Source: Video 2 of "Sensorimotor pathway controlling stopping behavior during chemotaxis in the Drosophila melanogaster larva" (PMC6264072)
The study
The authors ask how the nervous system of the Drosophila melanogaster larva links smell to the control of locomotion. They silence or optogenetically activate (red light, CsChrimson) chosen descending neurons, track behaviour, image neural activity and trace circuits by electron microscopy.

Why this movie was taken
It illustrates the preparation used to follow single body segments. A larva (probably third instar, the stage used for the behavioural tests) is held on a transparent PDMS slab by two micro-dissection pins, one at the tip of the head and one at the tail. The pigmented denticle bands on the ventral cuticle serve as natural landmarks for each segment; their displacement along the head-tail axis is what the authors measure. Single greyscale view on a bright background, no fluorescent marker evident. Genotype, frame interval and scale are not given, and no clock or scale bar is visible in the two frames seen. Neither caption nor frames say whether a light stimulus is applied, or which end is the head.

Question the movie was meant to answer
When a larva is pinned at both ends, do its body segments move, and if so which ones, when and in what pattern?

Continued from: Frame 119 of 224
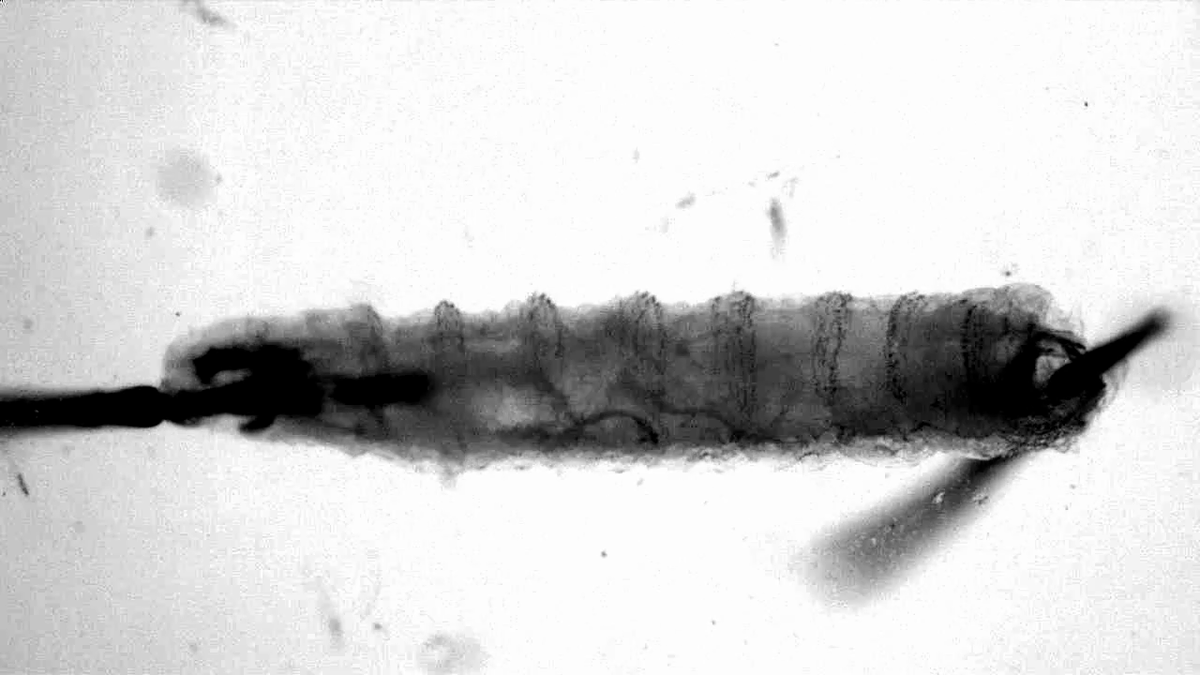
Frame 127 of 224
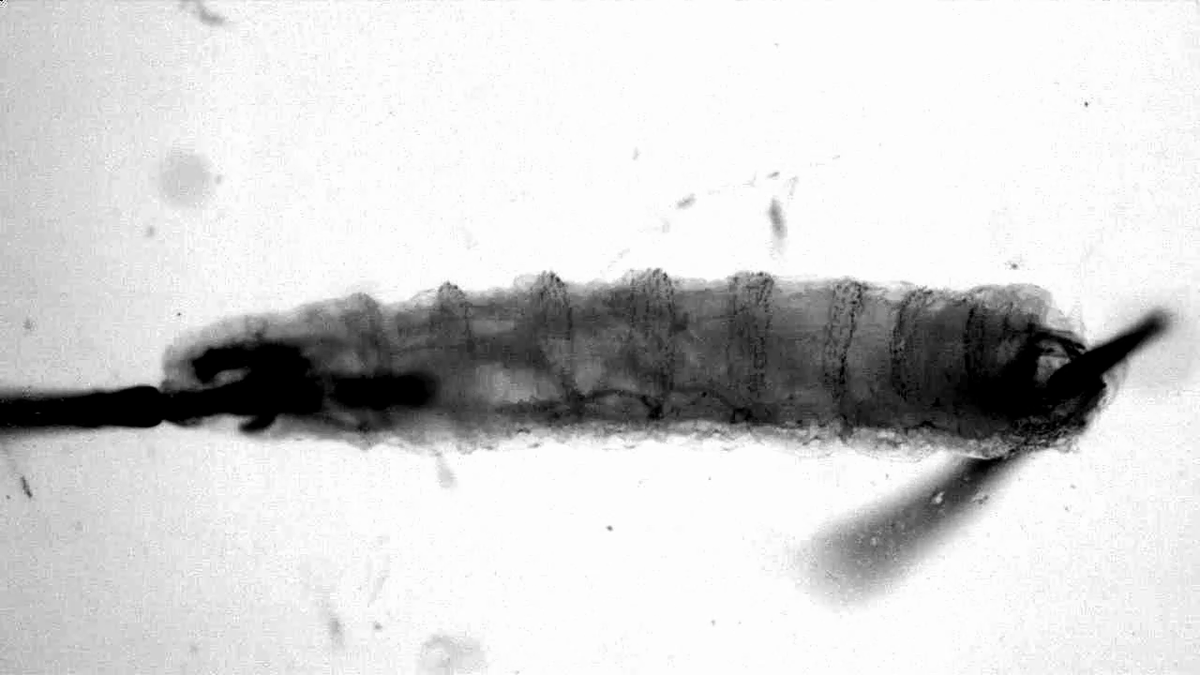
The pinned larva's posterior segments are shortening again, and the body wall looks much as it did around frame 62, before the second wave. A third forward-type cycle is therefore probably building. The third to sixth belts slide tailward nearly as a unit, mostly early and then more slowly, while those nearest each pin hardly shift. The sixth-to-seventh gap loses about a tenth, the first two gaps widen slightly and the mid-body gaps change little. The middle again acts as a passive link, transmitting posterior pull into anterior stretch.

This weakens recoil alone as the explanation for the tail-end shortening at frame 119, and favours early firing of posterior motor neurons, although anterior relaxation may still help. The trunk also bows toward the belted flank, as it did at this stage last time, so the bend probably belongs to the cycle. The interval of about 65 frames fits the earlier rhythm, but no belt has yet turned headward to confirm a third wave.

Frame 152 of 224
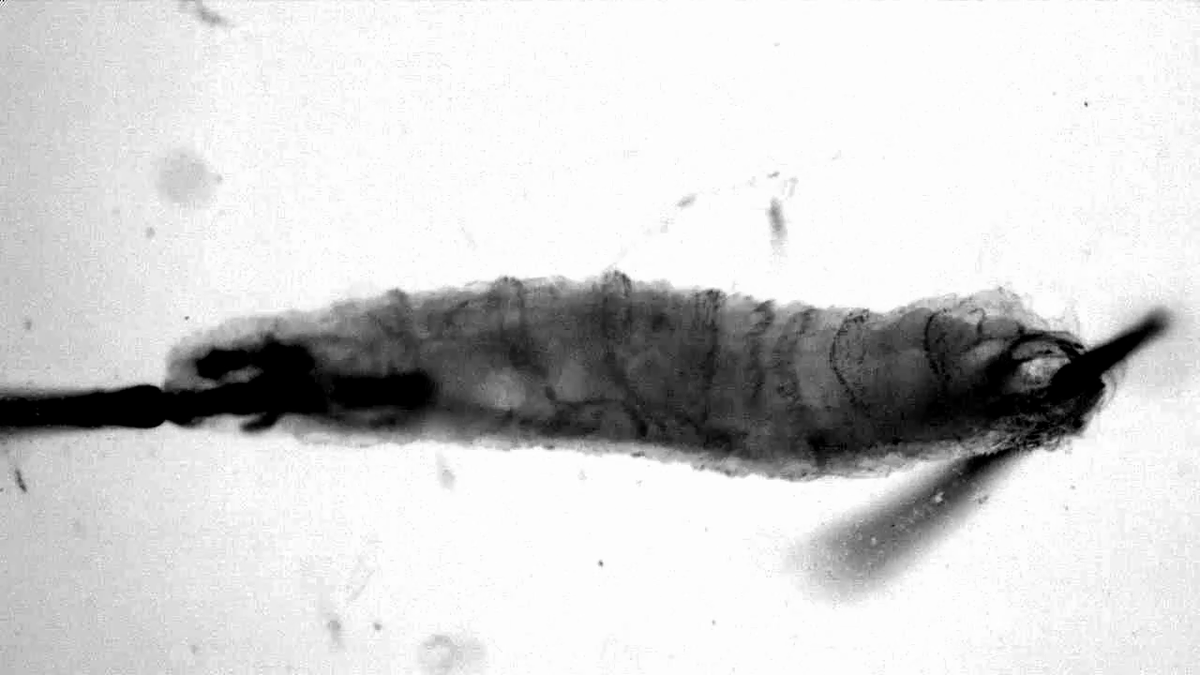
The body wall has launched a third forward-type wave, confirming the suspected build-up. The mid-body belts are first drawn tailward, slowly and then faster, while the gaps on either side of the seventh belt each shrink by roughly a third and the anterior segments stretch. The eighth belt turns headward about midway, with the sixth and seventh following almost at once. The fifth reverses several frames later, as the fifth-to-sixth gap collapses to roughly two-fifths and the fourth-to-fifth closes by nearly half. Meanwhile the gap behind the seventh reopens, and the sixth-to-seventh starts to. The fourth belt has stalled while those ahead still move tailward, so the front is entering mid-body.

At least two neighbouring segments are shortening together, which again suggests overlapping motor bursts. The bow toward the belted flank subsides as the posterior part of the opposite flank bulges, as in the second wave. A third launch about 60 frames after the last supports a sustained rhythm in the motor circuits, although stretch feedback from each cycle could help to time the next.

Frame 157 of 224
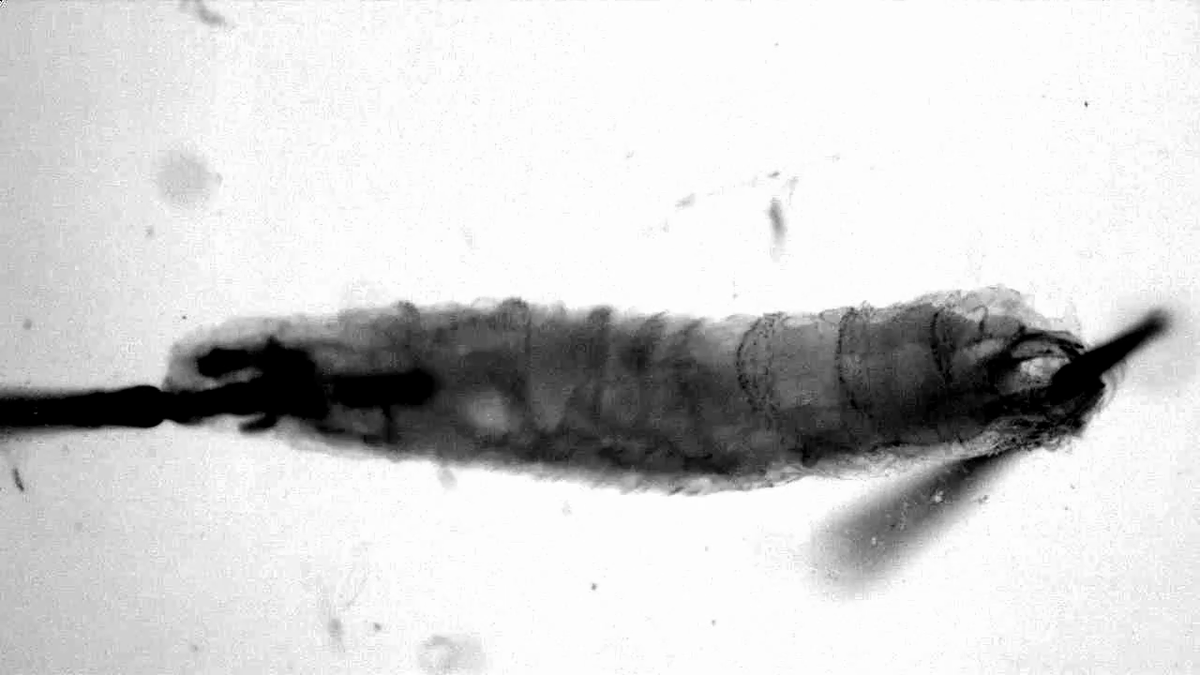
The third forward-type wave is crossing the mid-body, where segments are again recruited from tail to head while those behind re-extend. The fourth belt, stalled at frame 152, now moves headward with increasing speed. The third creeps tailward and holds, then turns headward only at the end, so its gap to the fourth shrinks by nearly half. The tightest spacing moves from the fifth-to-sixth gap to the fourth-to-fifth; two adjacent short gaps again imply overlapping motor bursts.

Behind this zone, the fifth-to-sixth gap roughly doubles and the sixth-to-seventh nearly does, probably as motor drive ends and pressure and pulling neighbours lengthen the relaxing wall. The first two belts shift only slightly tailward, so their segments are not yet clearly recruited.

The opposite-flank bulge travels headward with the contraction, which fits displaced internal contents better than independent struggling. This stage recurs about 60 frames after its predecessor, so the handover is repeating with stable timing as well as order.

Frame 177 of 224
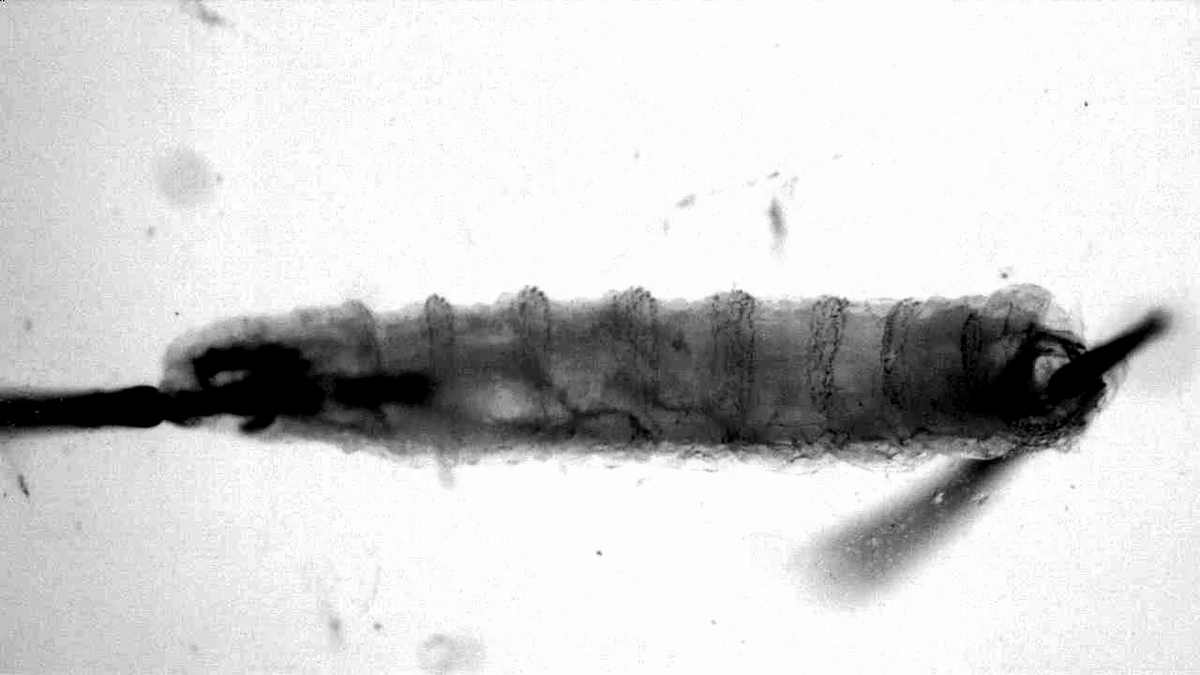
The third forward-type wave runs out at the head, and the body wall returns to its extended, nearly straight posture, about 60 frames after the second wave did so. The belts reverse in strict order: the fifth surges headward and then swings back, followed by the fourth, then the third, and finally the second, which recoils only slightly. The first belt creeps, jumps headward midway, then holds. The tightest spacing passes from the third-to-fourth gap to the second-to-third, which then more than doubles as those segments re-extend.

Behind the wave, the sixth to eighth belts move tailward throughout, and the sixth-to-seventh gap loses about a quarter, mostly while anterior segments are still contracting. Re-extending mid-body segments probably push the rear against the anchored tail, so this crowding alone does not prove a fourth cycle, although early posterior firing could add to it. The opposite-flank bulge moves headward and flattens, as expected if hemolymph redistributes once the anterior muscles relax.

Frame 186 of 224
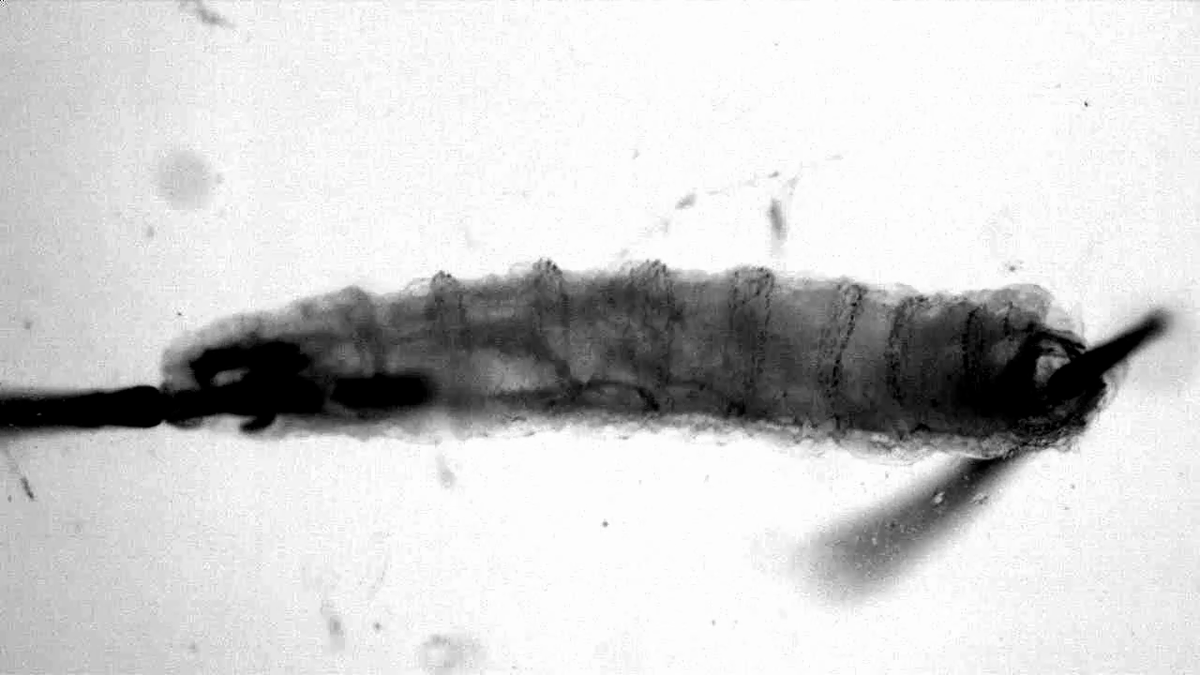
The posterior body wall keeps shortening, so a fourth forward-type cycle is probably building. The third to sixth belts slide tailward steadily, with no real rest; the fifth and sixth come to move fastest, the second follows by less, and those nearest the pins stay put. The sixth-to-seventh gap loses about a seventh and the gap behind it about a tenth, while the first two gaps widen by about a tenth and the mid-body gaps barely change.

Because the mid-body is no longer lengthening, its re-extension cannot explain this late crowding. Pull from posterior muscles, driven by their motor neurons, now fits better than the passive push favoured at frame 177, although relaxing anterior segments could still contribute.

The trunk bows toward the belted flank, as it did around frames 62 and 127, probably through higher muscle tension on the opposite, concave side. The build-up returns after about 60 frames, so the rhythm appears sustained, but no belt has yet turned headward to confirm a fourth wave.

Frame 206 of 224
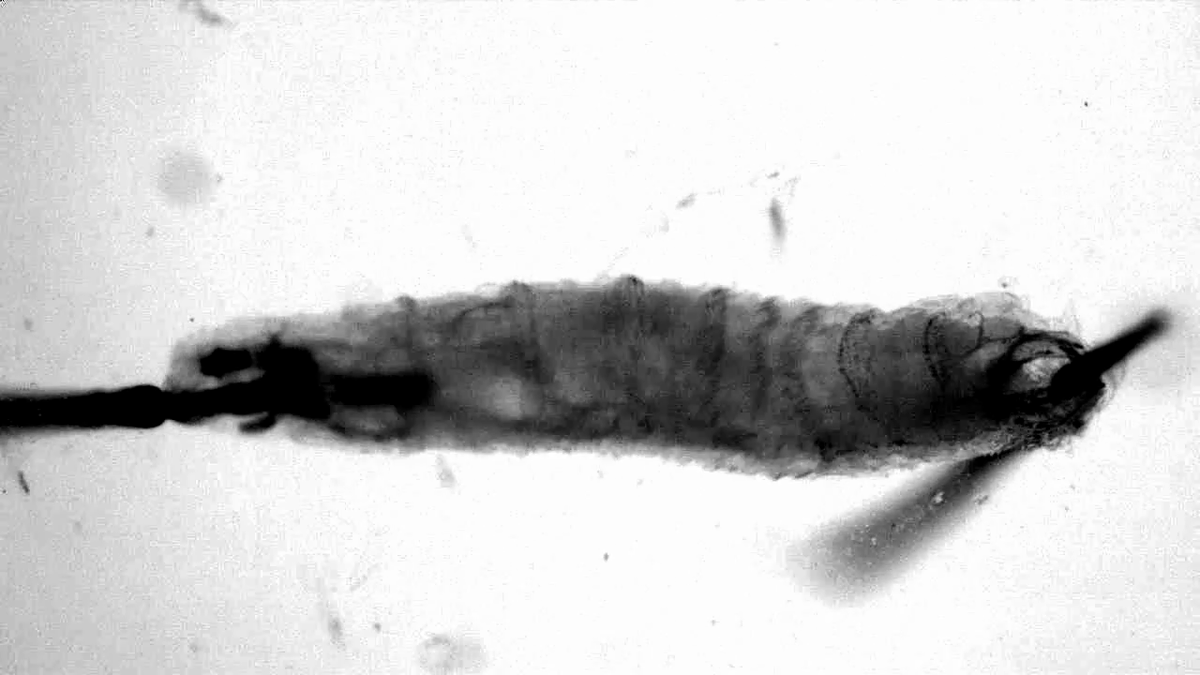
The rearmost body wall launches a fourth forward-type wave, so the crowding at frame 186 was indeed the build-up to a cycle. The third to fifth belts are first drawn steadily tailward while the sixth and seventh slow against the anchored tail; their gap shrinks by about a third, and the one behind the seventh by almost half. The eighth belt turns headward first, the sixth and seventh follow about five frames later at nearly the same time, and the fifth then reverses and surges. The fifth-to-sixth and fourth-to-fifth gaps each fall to about half, while the two gaps beside the seventh belt reopen. The fourth belt has stalled and those ahead still move tailward, so the front is entering mid-body.

Motor drive is probably ending in the rear segments while two neighbours ahead contract together, again implying overlapping bursts. The bow toward the belted flank deepens, then subsides as the opposite flank fills out.

This stage returns after about 55 frames, slightly sooner than before. The rhythm is therefore sustained but not rigidly timed, which leaves room for adjustment by sensory feedback or descending input, though neither is visible here.

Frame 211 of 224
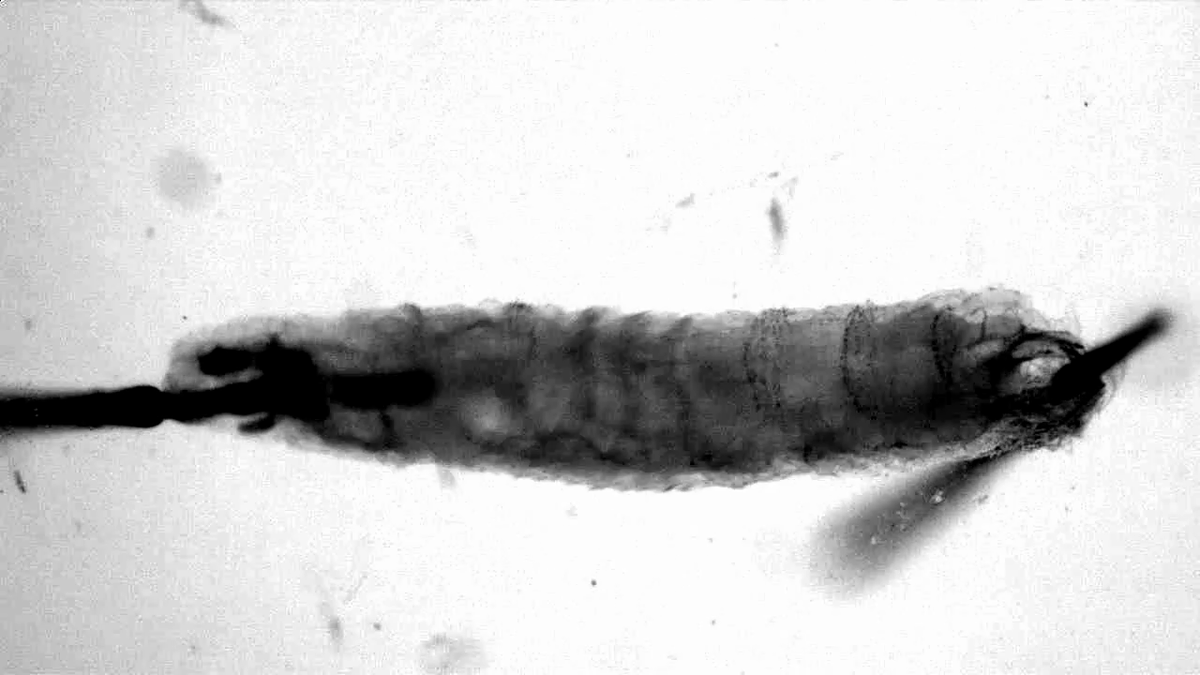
The fourth forward-type wave is crossing the mid-body, with each segment's shortening handed to the one ahead. The fourth and fifth belts run headward throughout, and the third accelerates after them, while the first two barely move. The tightest spacing therefore passes from the fifth-to-sixth gap to the fourth-to-fifth and third-to-fourth, now similarly short, the latter about half its earlier width. The second-to-third gap is already about a third shorter, so contraction again overlaps between neighbours.

Re-extension follows in the same order: the sixth-to-seventh gap reopens early and then slows, and the fifth-to-sixth doubles late, probably as motor drive ends in each segment. A pale internal region slides headward although the second belt beside it stays still, as it did while the earlier waves crossed mid-body. The viscera and hemolymph are thus probably pushed ahead of the local muscle contraction, which fits the opposite-flank bulge advancing.

The wave is slightly further along than at frame 157, supporting a cycle somewhat shorter than 60 frames, with the segment order unchanged.

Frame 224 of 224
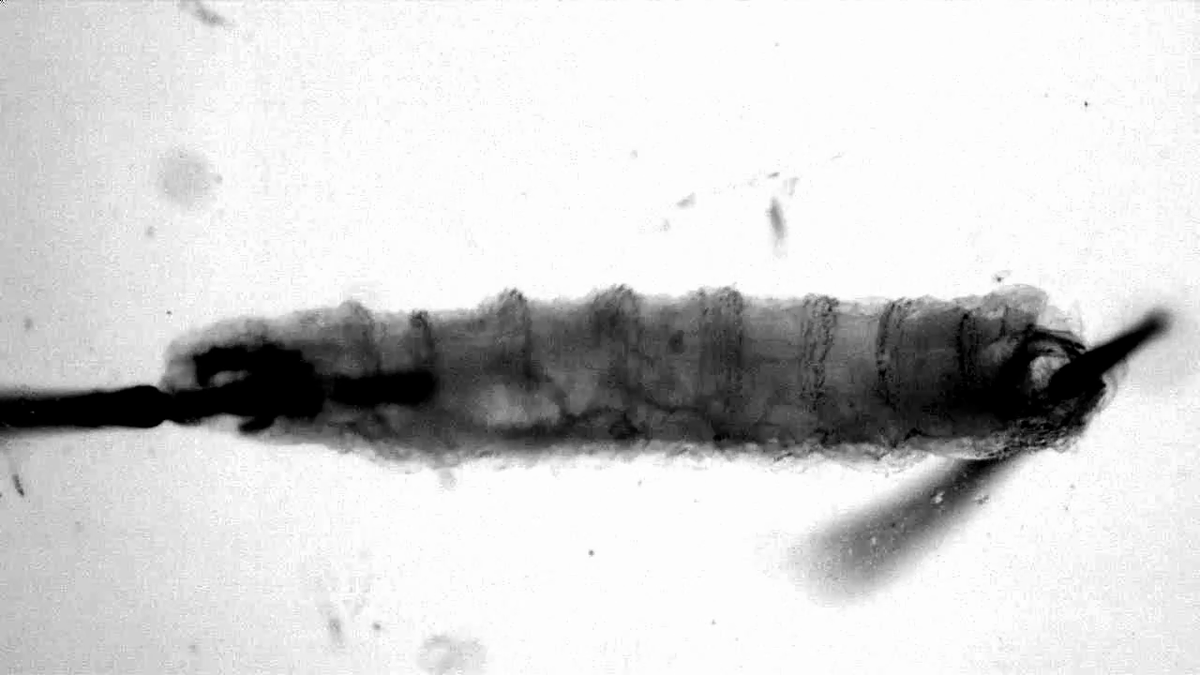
The fourth forward-type wave reaches the head as the movie ends, and the segments behind it have re-extended. Belts turn back tailward in order: the fifth and fourth early, then the third, which drifts slowly back. The second runs headward and slows, while the first creeps, jumps headward and is still edging that way at the end. The second-to-third gap shrinks by nearly half and then more than doubles; the first-to-second becomes the shortest and has barely begun to reopen, so the foremost tracked segment probably remains contracted. The opposite-flank bulge flattens as mid-body lengthens, probably redistributing hemolymph.

The sixth-to-seventh gap loses about a fifth or more, but as at frame 177, push from re-extending mid-body can explain this; a fifth cycle is not shown.

Four tail-to-head waves thus answer the movie's question: pinned segments move rhythmically in crawl order, without net travel. Segmental cord circuits probably generate the sequence, though the movie cannot reveal whether descending commands or sensory feedback sustain it.

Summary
The larval body wall is a pressurised muscular tube. Motor neurons of the ventral nerve cord shorten each segment, and relaxation, fluid pressure and neighbours' pull probably re-extend it. Pinned at both ends, the animal repeated a forward-crawl-like cycle four times without travelling.

In each cycle, posterior segments shortened against the anchored tail and stretched the front; frame 1, with its sixth and seventh belts already close, was probably in this phase. The eighth belt, nearest the tail pin, then turned headward around frames 21, 79, 139 and 194, just ahead of the sixth and seventh. Shortening passed headward through overlapping neighbours while segments behind re-extended. Waves left the posterior body by about frames 30, 90, 152 and 206, crossed mid-body around 35, 95, 157 and 211, and reached the foremost segments around 44–55, 104–119, before 177, and by 224. Between the first three waves the body returned to an extended, nearly straight posture (frames 55, 119 and 177). Cycles lasted about 60, 60 and then 55 frames, and each wave took about half its cycle. Segmental cord circuits probably set the sequence, but neural activity was not recorded.

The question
Yes, the body segments move, and the movie answers this clearly for this animal. All tracked belts shift: those in mid-body by up to about one and a half segment lengths, those beside the pins by about half. They move slowly tailward during posterior build-up (frames 62–90, 127–152, 186–206), then quickly headward in tail-to-head order (30–55, 90–119, 152–177, 206–224). The first belt moves last, and belts behind the front swing back. A similar preparation pinned at head and tail also shows spontaneous forward-like waves (PMC10409504).

The head-tail assignment rests on the tapered end and probable mouth skeleton; if reversed, the waves would be backward. One larva without a timescale cannot give speeds or show how typical this is, and about a third of the frames repeat the one before, so brief pauses cannot be read. Whether light, descending commands or sensory feedback affects the rhythm is unanswered.

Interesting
1. The rear shortens long before it leads a wave. The sixth-to-seventh gap narrows almost continuously from one wave's passing to the next launch, yet the middle belts' tailward drift slows near frames 62, 127 and 181 and then quickens. Passive push and recoil may therefore hand over to active posterior contraction, which occurs between waves in freely crawling larvae (PMC10409504). The timing is clear; the cause is a guess. Test by imaging posterior muscle calcium, and by silencing proprioceptors, in pinned larvae.

2. A pale internal region beside the second and third belts turns headward with the distant fifth belt (about frames 25, 86, 144 and 201), roughly five to nine frames before the third belt and earlier still than the second. Internal contents therefore probably move ahead of local contraction, driven by fluid pressure. The repeat in all four waves is clear, but organ identity is not. Test by tracking labelled gut and muscle together.

3. The trunk bows toward the belted flank during build-up, straightens as the wave crosses mid-body, and its front half then swings the other way. This may reflect uneven dorsal-ventral muscle recruitment. The repetition is clear, but its cause is uncertain because the larva is rolled and could twist. Test by pinning larvae at different roll angles while imaging calcium in dorsal and ventral muscles.

